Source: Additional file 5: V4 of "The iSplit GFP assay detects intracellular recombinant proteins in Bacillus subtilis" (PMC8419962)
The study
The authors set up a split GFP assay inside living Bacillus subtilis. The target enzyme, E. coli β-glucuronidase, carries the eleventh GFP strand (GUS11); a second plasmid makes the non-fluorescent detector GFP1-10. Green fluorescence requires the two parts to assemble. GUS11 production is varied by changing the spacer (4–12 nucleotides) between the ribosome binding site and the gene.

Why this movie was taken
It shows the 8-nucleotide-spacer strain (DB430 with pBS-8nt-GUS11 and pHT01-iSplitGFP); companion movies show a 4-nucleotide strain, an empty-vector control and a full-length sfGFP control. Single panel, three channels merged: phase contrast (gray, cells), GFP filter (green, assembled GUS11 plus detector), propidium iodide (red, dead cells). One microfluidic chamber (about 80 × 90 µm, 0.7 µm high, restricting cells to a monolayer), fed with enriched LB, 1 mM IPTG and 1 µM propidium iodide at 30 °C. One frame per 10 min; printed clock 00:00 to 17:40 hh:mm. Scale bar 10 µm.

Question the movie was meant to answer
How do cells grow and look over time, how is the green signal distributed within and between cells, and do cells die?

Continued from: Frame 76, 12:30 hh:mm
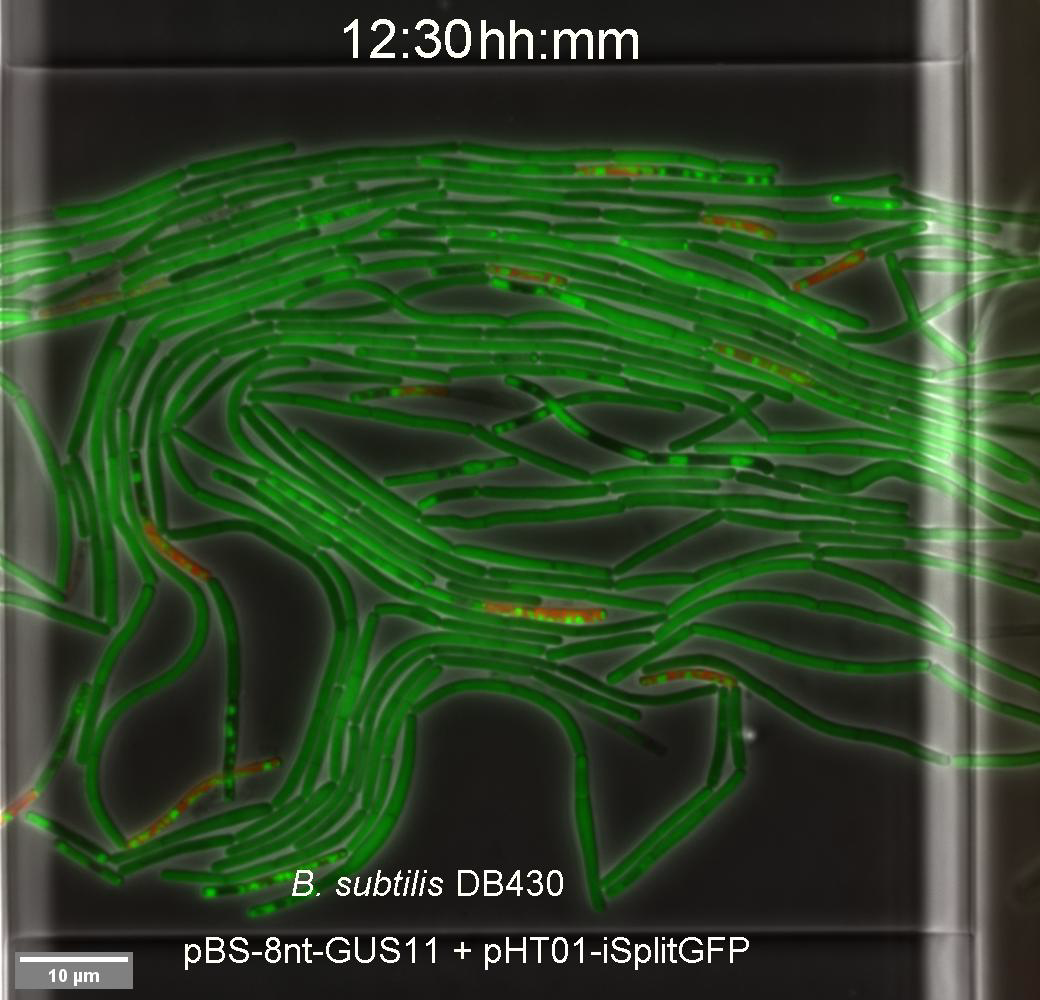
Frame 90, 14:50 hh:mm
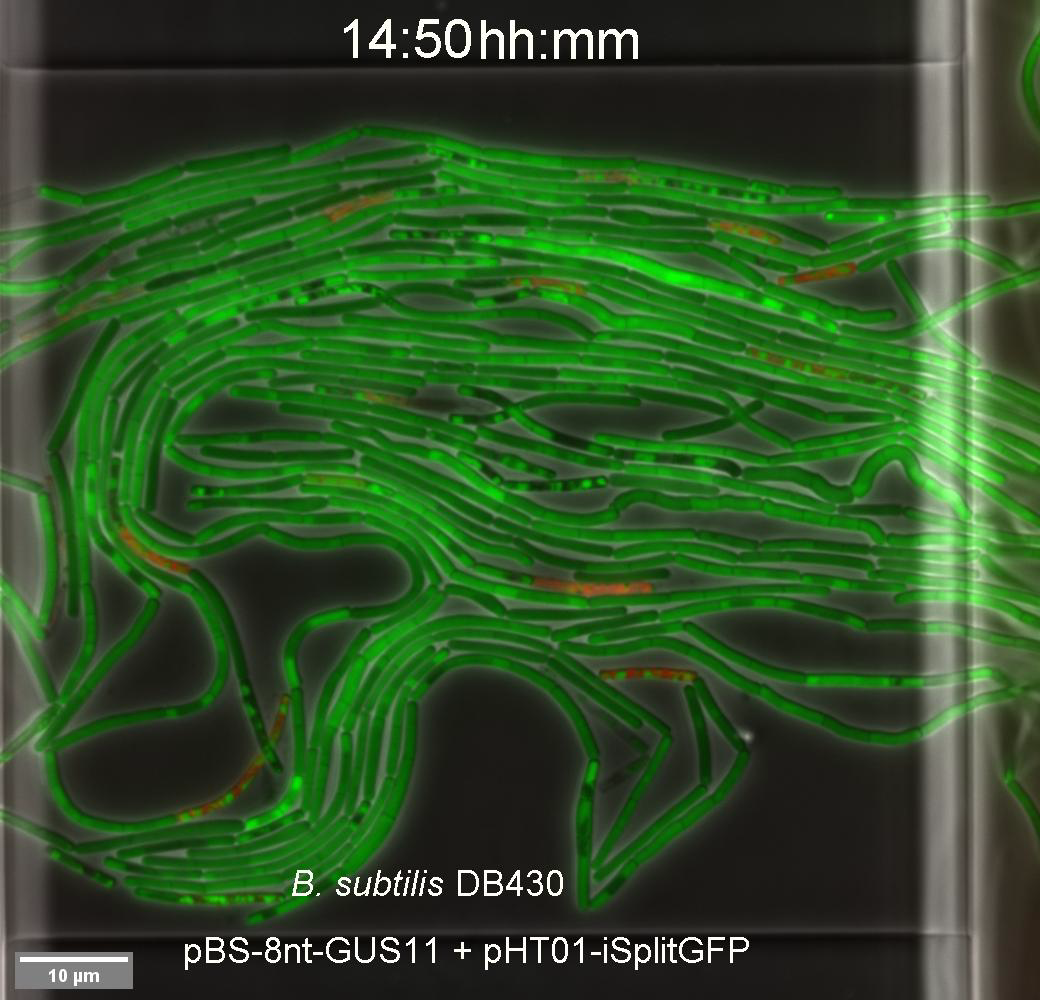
Living cells keep elongating, though slowly, while aggregation and death remain scattered. Chains fill most of the central gap and buckle into tighter folds, but the lower-bundle corpse is carried only about 5 µm in over two hours, after about 4 µm in the preceding 50 min.

A central cell with nearly even GFP breaks into patches and dark gaps between 12:50 and 13:40, then excludes propidium iodide through 14:50. Here clumping clearly precedes any detectable breach. Another cell, in the folded bundle, gains faint propidium iodide from about 13:30 over fairly even GFP without obvious clumping, so death probably has more than one route. An upper-edge cell follows from about 14:10.

The lower-bundle corpse loses most of its GFP patches by 13:20, so patches are not all durable aggregates; some may be trapped soluble or loosely clustered complex.

A long upper-bundle cell brightens strongly but smoothly from about 13:30, as do shorter cells in the lower fold somewhat later. They probably dilute complex less or make more, and high GFP alone does not enforce visible aggregation.

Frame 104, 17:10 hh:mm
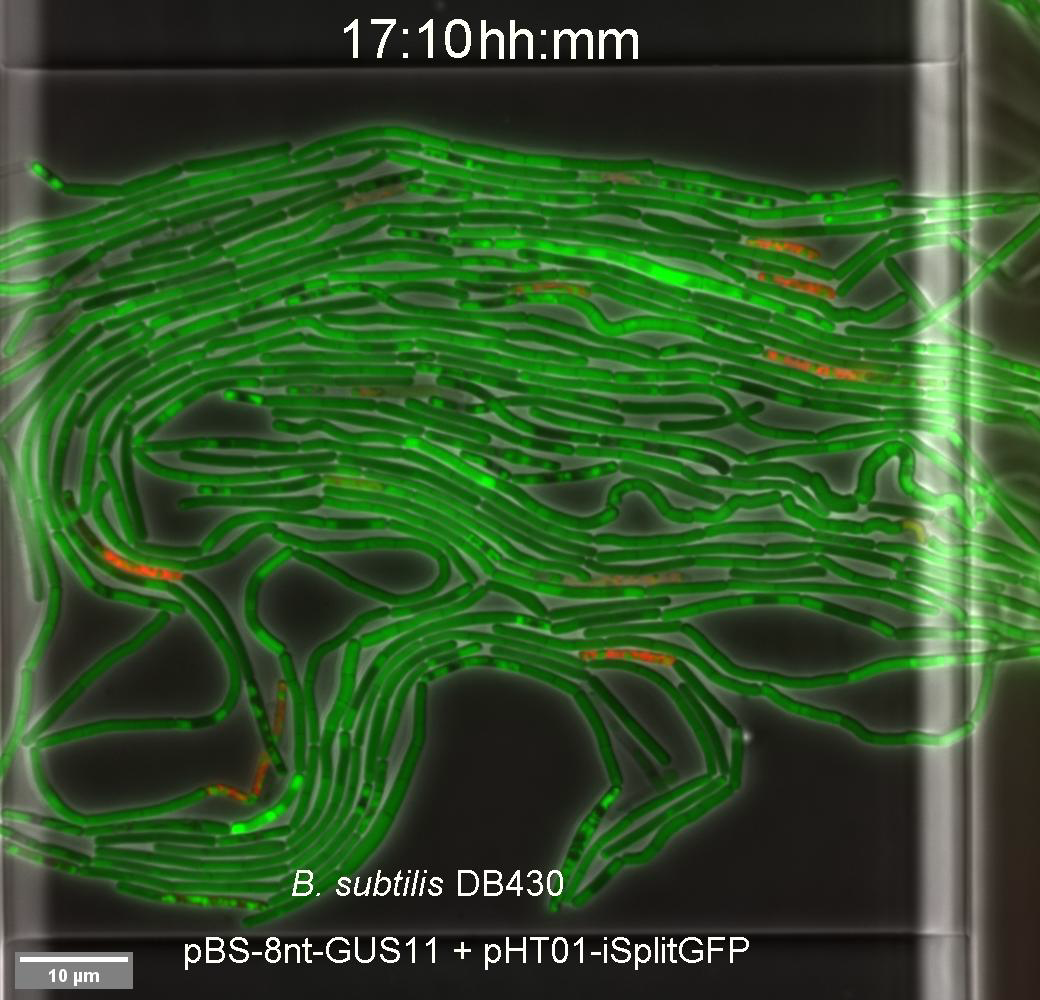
Expansion has nearly stopped. From about 15:00 to 16:50 almost every part of the chamber shifts less than 0.3 µm per 10 min, and the lower-bundle corpse moves only about 3 µm in over two hours, most of it after 16:50. What elongation remains buckles chains and corpses. A chain beside the left bend folds into a nearly closed loop, and the lower-left corpse kinks sharply as neighbours push on it, probably because it has lost turgor.

Corpses keep changing after their first breach. Propidium iodide climbs slowly in the bend corpse, then jumps between 16:40 and 16:50 in that corpse and several on other chains at once, while two others do not respond. Such synchrony suggests a shared change around the cells, perhaps dye or medium exchange, more than each corpse becoming leakier by itself. By 17:10 the lower-bundle corpse has instead lost half of its signal, so nucleic acid may be washing out or degrading there.

Clumping spreads without immediate death: a cell on the lower hinged chain is patchy from about 15:00 and still excludes propidium iodide. A central cell brightens, while the bright upper-bundle cell barely moves, consistent with arrested growth limiting dilution. Most cells keep largely even GFP.

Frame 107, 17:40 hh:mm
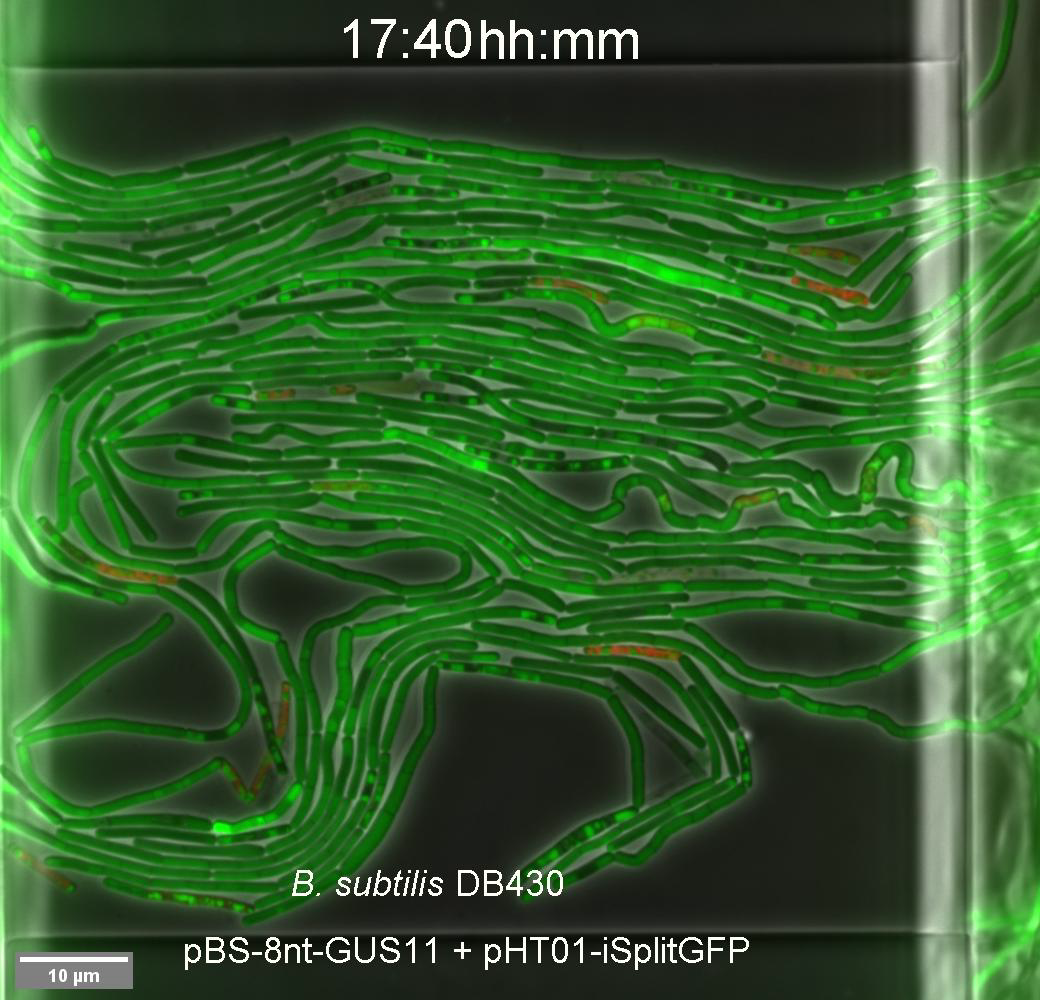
A third burst of death begins, with at least six cells on several chains taking up propidium iodide within 30 min. Two sharply buckled neighbouring chains near the outlet contribute three: one cell at 17:20, one at the foot of the steep arch by 17:30 and one at another bend by 17:40. A swollen cell beside an existing corpse in the upper bundle follows. These four were evenly GFP-filled at 17:10, so a heavy shared load or weak envelope may act; bending strain could contribute, since buckling came first. Two others, at the lower-left opening and in the centre, were already patchy, so here clumping preceded envelope failure.

At the right-hand hinge, an evenly GFP-filled cell turns patchy between 17:20 and 17:30 and still excludes propidium iodide, so clumping can be abrupt. Propidium iodide falls together between 17:10 and 17:20 in the bend, lower-left and lower-bundle corpses, and less in the one below. That timing points to a change in the surrounding medium or dye supply, which may also have stressed living cells.

By 17:40 a GFP-bright tangle masses outside both openings, and the lower-bundle corpse is carried about 4 µm in 30 min, probably by flow; the tangle's glow inflates GFP near the edges. Most cells inside still keep even GFP.

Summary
*B. subtilis* makes GUS11 and the dark detector GFP1-10 from separate plasmids; their assembly yields fluorescence, which growth dilutes, while propidium iodide reports envelope failure. One founder, carrying a bright polar mass, never grows and admits propidium iodide at 01:50. The other doubles about every 50 min until 04:40, building chains that hinge at joints and slide into bundles, with diffuse GFP. GFP rises between 06:10 and 07:00, when compact foci appear in a minority of cells; one cell dies at 06:10, and about ten more by 08:40. Movement almost halts from 08:10 to 09:00 while GFP climbs, then resumes. Around 10:00, flow probably strips biomass away. The survivors repack the chamber, slow after about 12:00 and are almost still from 15:00 to 16:50. From 10:10-10:20, even GFP breaks into patches and dark gaps in a growing minority of cells, probably as complex clumps between nucleoids. Some patchy cells exclude propidium iodide for hours. Further bursts of death start at 11:00 and 17:20, yet most cells keep even GFP. Expression burden probably contributes to the slowing, but crowding, flow and nutrient supply could too.

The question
The movie answers this partly. Growth is clear: long, chained cells expand rapidly to 04:40, pause at 08:10-09:00, still export biomass at 09:50, and slow after about 12:00. GFP distribution is also clear: mostly diffuse, uneven between neighbours, with foci from 06:10-06:40 and patchy cells from 10:20 to 17:40. Cells do die, as a minority in bursts (07:20-08:40, 11:00-12:00, 17:20-17:40), but outflow and fading propidium iodide prevent a reliable death rate. The movie does not establish that GUS11 aggregation causes death: some cells die with even GFP, while patchy cells survive.

The companion movies help, with one chamber each. Empty-vector and full-length sfGFP cells mostly keep moving until at least 16:00, so fullness alone does not explain the stall: the sfGFP chamber is packed too. In hourly checks, at most 4 cells show propidium iodide together there, against up to 14 here, and the sfGFP cells examined stay even. The 4-nucleotide strain is dimmer, yet it also stalls and a few of its brighter cells turn patchy. Stalling and patchiness therefore accompany GUS11 or its detector, but do not simply track spacer strength; in earlier work 7-9 nucleotides raised GUS yield well above 4 (PMC7392706). Unassembled GUS11 stays invisible.

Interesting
1. Patches differ in durability. The founder's polar mass dims but outlasts envelope failure by hours, whereas the lower-bundle corpse loses most patches by 13:20. GUS11 may form both insoluble aggregates and looser clusters. I am fairly sure of the difference, less of its cause. Photobleaching recovery and a tagged chaperone or DNA stain would test this.

2. Even GFP can turn patchy within 10 min (10:50-11:00 near the outlet; 17:20-17:30, right-hand hinge), in the hinge cell without propidium iodide entry. This seems fast for gradual accumulation and could reflect a sudden loss of turgor or energy, or nucleoid compaction. The timing is clear, the mechanism speculative. Faster imaging with membrane-potential and nucleoid dyes would help.

3. Propidium iodide rises together in several separate corpses at 16:50 and falls together at 17:20, just as new deaths begin, some on buckled chains. A change in flow or medium may have altered dye supply and stressed living cells; bending strain or an inherited load could add to it. The synchrony is clear, the cause uncertain. Logging flow and dye concentration, and comparing curvature and prior GFP with death by lineage, would separate these.

